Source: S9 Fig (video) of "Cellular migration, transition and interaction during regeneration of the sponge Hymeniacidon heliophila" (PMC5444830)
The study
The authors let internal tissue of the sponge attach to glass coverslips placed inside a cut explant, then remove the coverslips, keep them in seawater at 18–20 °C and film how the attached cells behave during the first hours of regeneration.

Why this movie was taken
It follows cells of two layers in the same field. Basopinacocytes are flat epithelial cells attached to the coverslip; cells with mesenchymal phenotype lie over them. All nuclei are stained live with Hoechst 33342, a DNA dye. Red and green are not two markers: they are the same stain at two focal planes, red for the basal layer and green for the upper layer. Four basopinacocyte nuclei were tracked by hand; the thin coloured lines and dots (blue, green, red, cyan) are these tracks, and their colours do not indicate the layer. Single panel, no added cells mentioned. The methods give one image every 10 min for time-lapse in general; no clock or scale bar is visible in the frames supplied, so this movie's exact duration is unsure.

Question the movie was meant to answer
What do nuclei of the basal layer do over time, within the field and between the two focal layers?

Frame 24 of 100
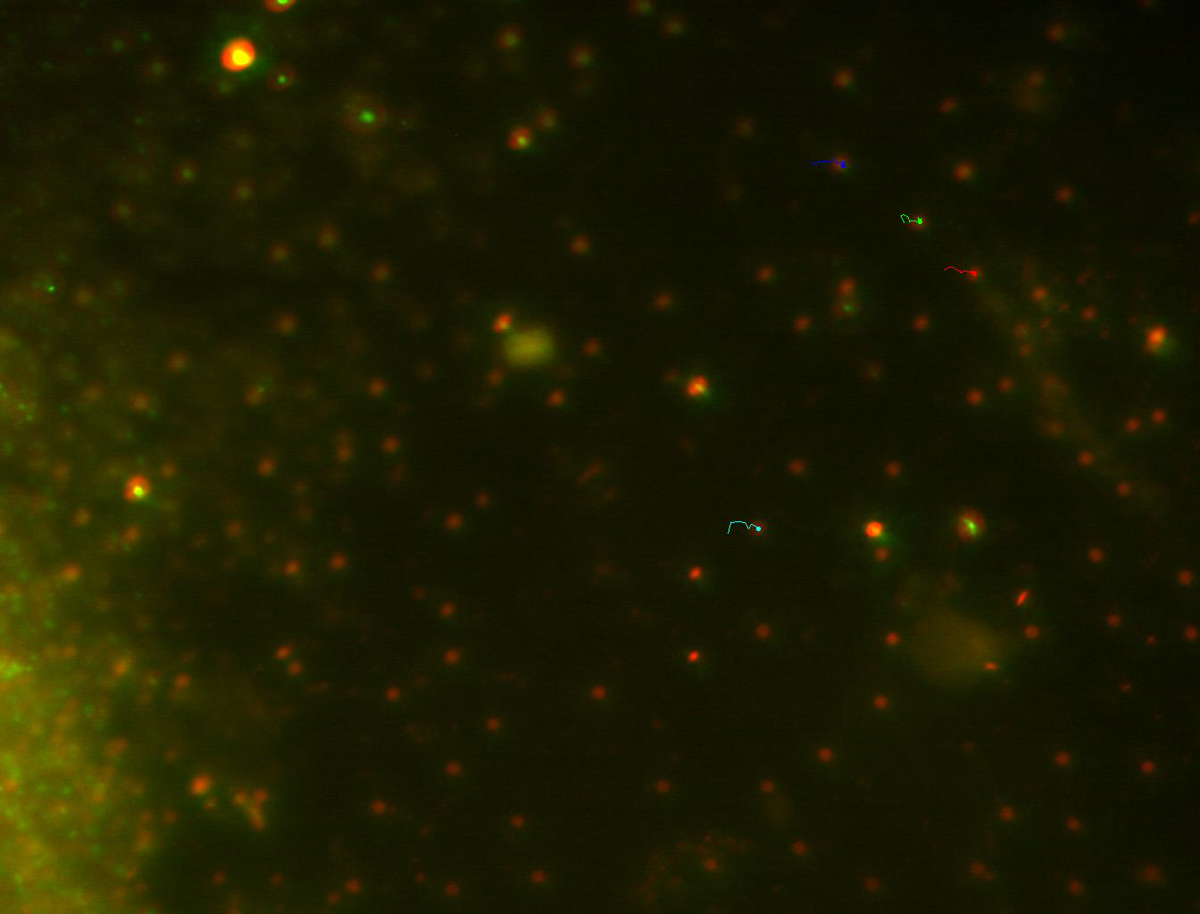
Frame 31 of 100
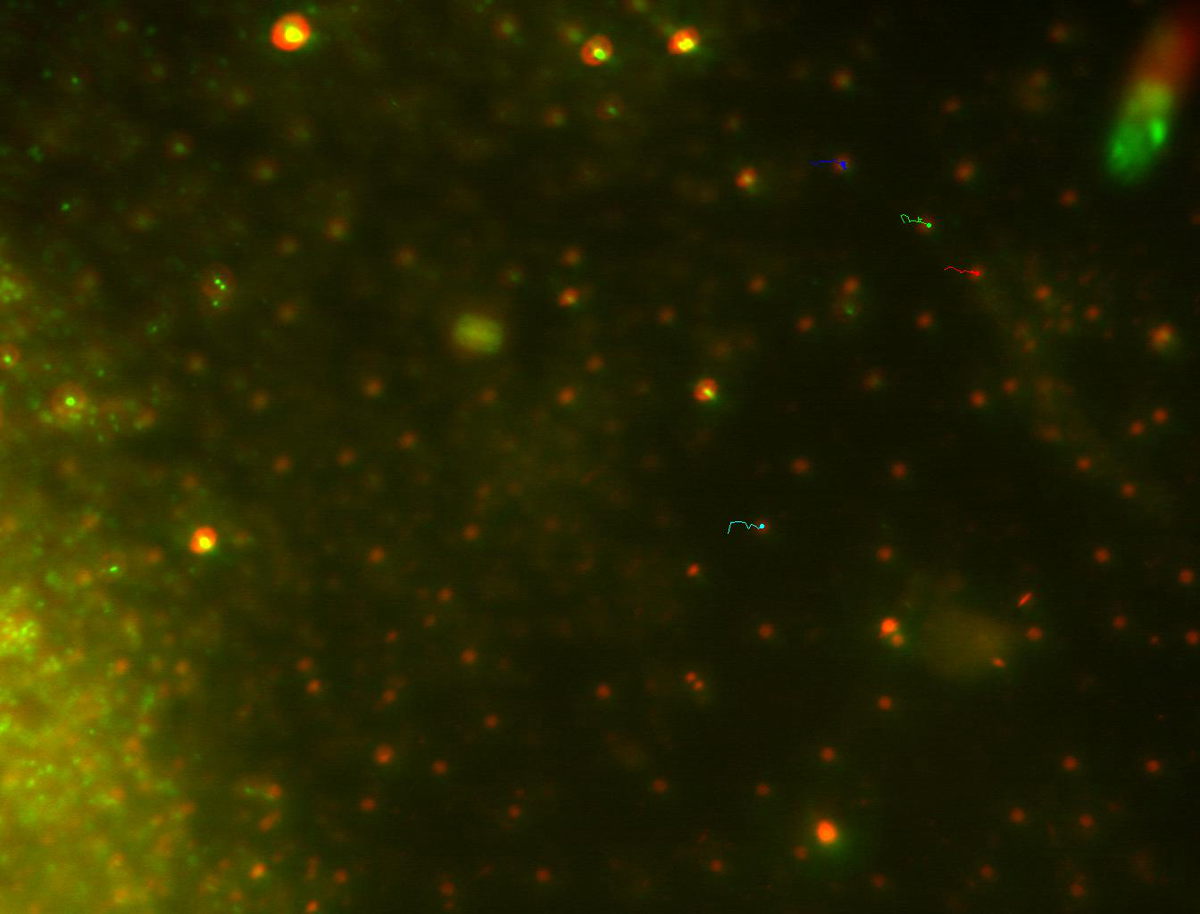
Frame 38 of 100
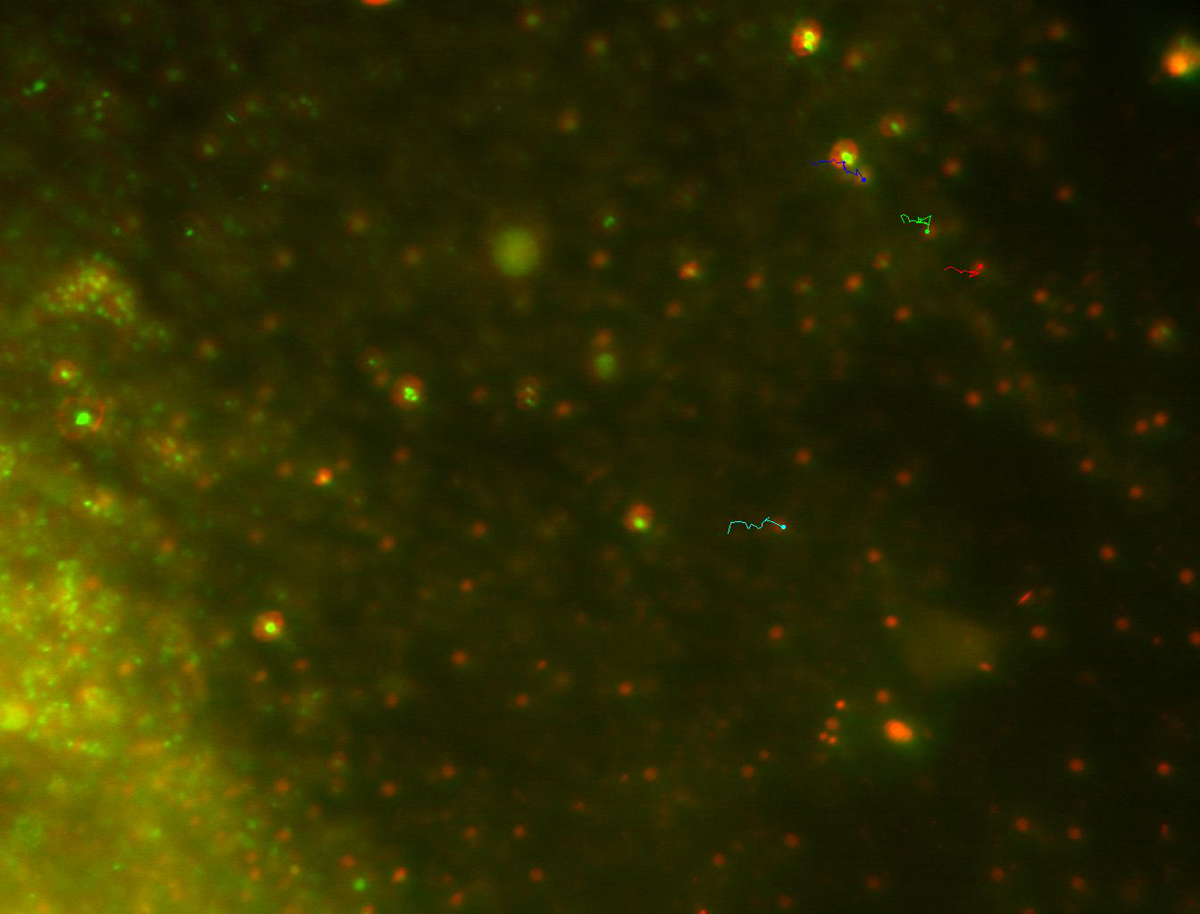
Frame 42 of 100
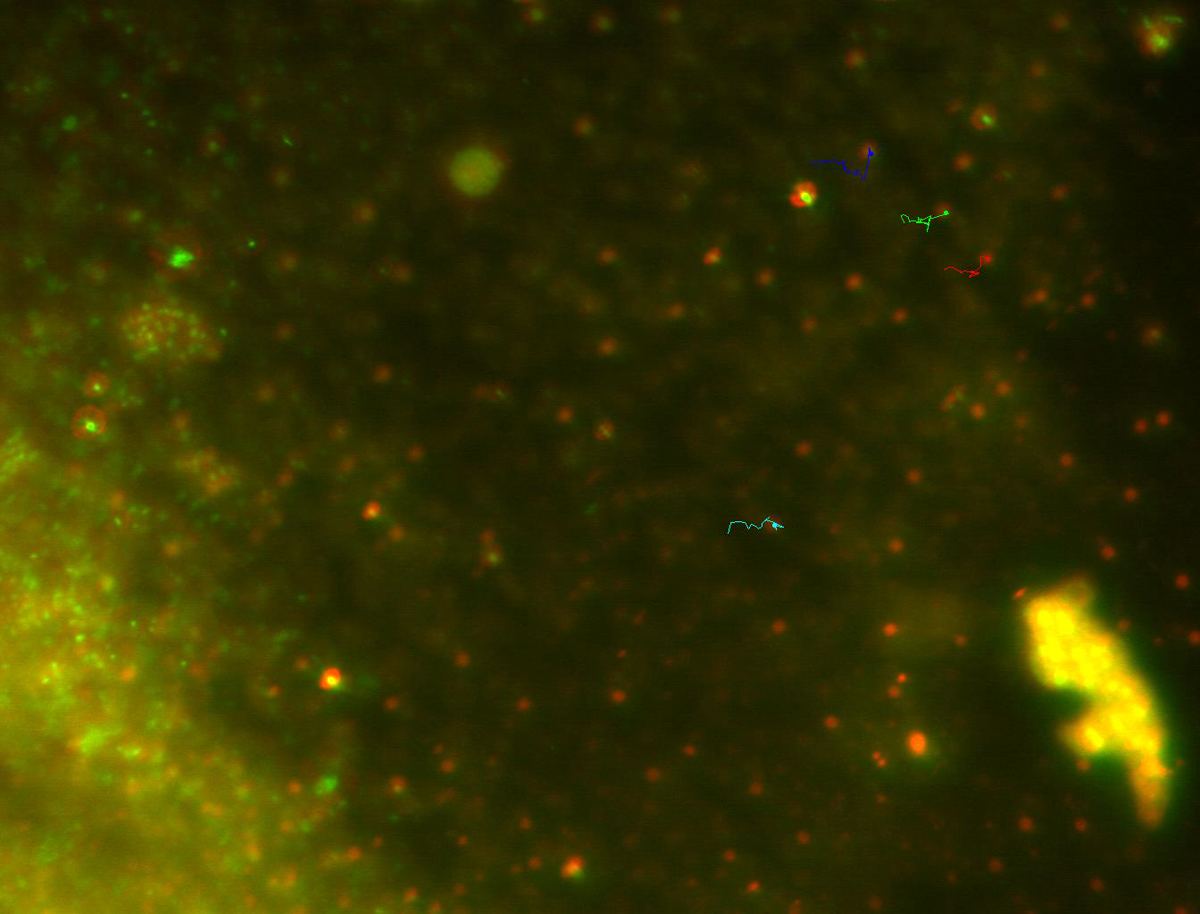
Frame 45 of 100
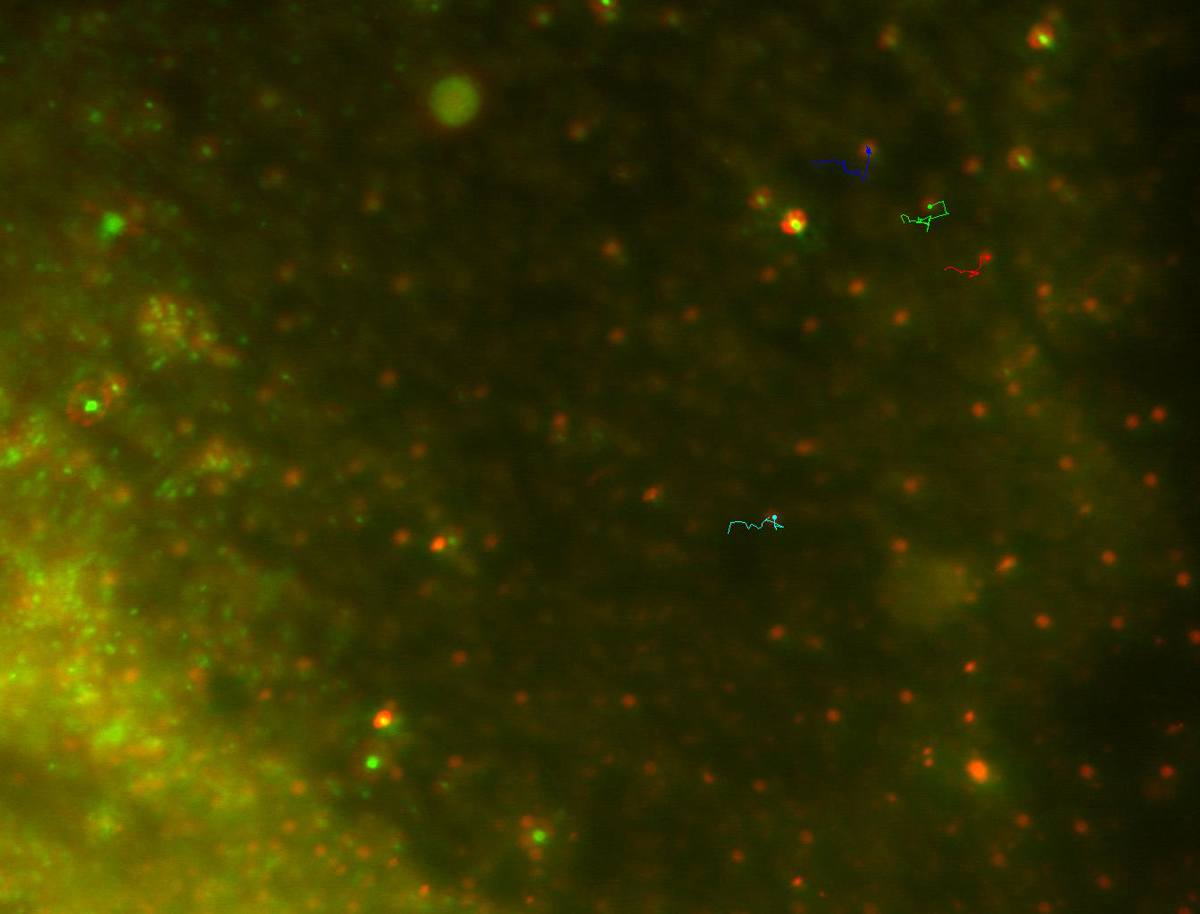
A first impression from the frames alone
Basal epithelial nuclei switch from nearly still to individually motile as the tissue edge passes over them. Seen: basopinacocytes not yet reached by the edge keep their neighbours and barely move. Around the arrival of the edge, the uppermost, second and isolated tracked nuclei leave their small shared path and take irregular steps. Nuclei farther out stay still until the edge nears them. Drift cannot produce this position-dependent onset. Inference: the covering tissue pulls on the sheet, signals to it or changes its adhesion, so the epithelium is recruited locally instead of being motile throughout. Only the coincidence in time is shown.

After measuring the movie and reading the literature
Sponge base cells start moving as tissue nears
In one film of a regenerating sponge, flat cells stuck to the glass hardly move until an advancing tissue edge comes near, then begin to wander, so that the start of movement sweeps across the field together with the edge; 71 of 81 nuclei that could be followed on both sides of the edge's arrival sped up.

When this sponge begins to regenerate, its basal epithelium is a thin sheet of flat cells glued to the glass. A denser tissue, seen as haze from out-of-focus stained nuclei, spreads over it from the left. The first reader proposed that basal nuclei are quiet until that edge reaches them. In this one field the pixels bear this out, with corrections; why it happens is untested.

The short path shared by the hand tracks early on is mainly drift of the whole field: ten spots that never leave the glass show 26 px of it by frame 25. With drift removed, 71 of 81 nuclei followed on both sides of the edge's arrival speed up, from a median of 1.1 to 3.3 px per frame, while the fixed spots under the same haze go from 0.5 to 1.2. Onset sweeps across the field, median frame 16.5 at the left to 36.5 at the right. At one clock time, nuclei far ahead are quiet and covered ones are fast. Time since edge arrival explains more variance than clock time and more than all 300 shuffles. Isolated spots and the authors' own four tracks show the change too.

Several measurements set limits. Only 67 of 173 tracks have a clean switch. Once position across the field is removed, onset no longer follows arrival, so the data show a wave travelling with the edge, not a response to the edge at each nucleus. A first onset test failed. Fifty-two of 179 tracks end before the edge.

Speed starts to rise 40-60 min before the steepest haze rise, which would make covering too late to be the trigger. But the lead shrinks to 1.5 frames with a low haze threshold, and none of the four hand tracks leads. Before arrival 96 of 151 nuclei are displaced slightly towards the mass, which is only weak evidence for pulling.

In S8, by eye, basal nuclei keep their places until crawling cells are near. In S7, without a passing edge, basal cells also wander and gather in the end, so arrival is not strictly needed.

The source paper reports basal cell conversion and migration, prints these tracks in Fig 12 and suggests that contact with mesenchymal cells matters. A 2026 paper on the same species says that collective mesenchymal migration induces pinacocyte transition. What remains new is the timing, measured. Removing part of the tissue and labelling membranes would test the cause.

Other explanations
1. The sheet loosens as its own travelling wave from the same side, and the tissue follows (20%). For: speed rises before the haze is steepest; onset follows x, not edge irregularities. Against: hand tracks do not lead; S8 nuclei look still until cells are near.
2. Nuclei mobilise on a time schedule or gradient set by distance from the mass, without any role of the edge (10%). For: x and arrival are nearly collinear, and the partial correlation is nil; S7. Against: pure absolute time explains less than lag.
3. Identity swaps with incoming nuclei (5% as the whole effect; it may inflate later speeds). For: 52 of 179 tracks end before the edge. Against: isolated spots, hand tracks, rise before the haze.
4. Haze degrades localisation (3%): fixed spots go only from 0.5 to 1.2 px.
5. Drift, exposure or global light damage (2%): drift was removed; nuclei differ by position at one time; only frame 1 differs in exposure.
Within the leading explanation, scout cells ahead of the haze may be the trigger: large bright nuclei precede it and single fusiform cells precede the mass in S8. They were not scored nucleus by nucleus.

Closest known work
PMC5444830 (source, opened): same movie; basal cells convert, migrate and stay basal; contact suggested as a modulator. New here: onset that sweeps with the edge, measured over all trackable nuclei, with drift removed.
PMC13582140 (opened, passages; same species, 2026): tissue first spreads over basal-only regions, and pinacocyte EMT 'is induced by collective mesenchymal cell migration', citing the source and Costa et al. 2020. Nearest statement of the idea; it is a discussion sentence about gaps in the outer layer, with no tracking in the passages read. Costa 2020 was not found and not read.
Not opened, abstracts only: PMC4556153 and PMC4536211 (sponge wound repair by epithelial cell conversion); PMC7542457 (unjamming in airway epithelium), quiet epithelium becoming migratory with a different trigger.
What is left as new: the edge-linked timing, as a measurement, in this one field.

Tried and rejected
Onset as cumulative displacement over 6 px: rho with arrival 0.28, 0.05 (x>400), -0.16 (x>800), median 5 frames early. I attribute the failure to slow creep crossing the threshold, an inference; the step-speed change-point was chosen after this result, so the shuffle and fixed-time tests, which need no onset call, carry the claim. Partial correlation given x: nil. Texture decorrelation in S7 and S8 mixes layers and was not used. A push-pull pattern along x weakened along the edge normal: the inward part stayed small and the outward part afterwards was not significant.

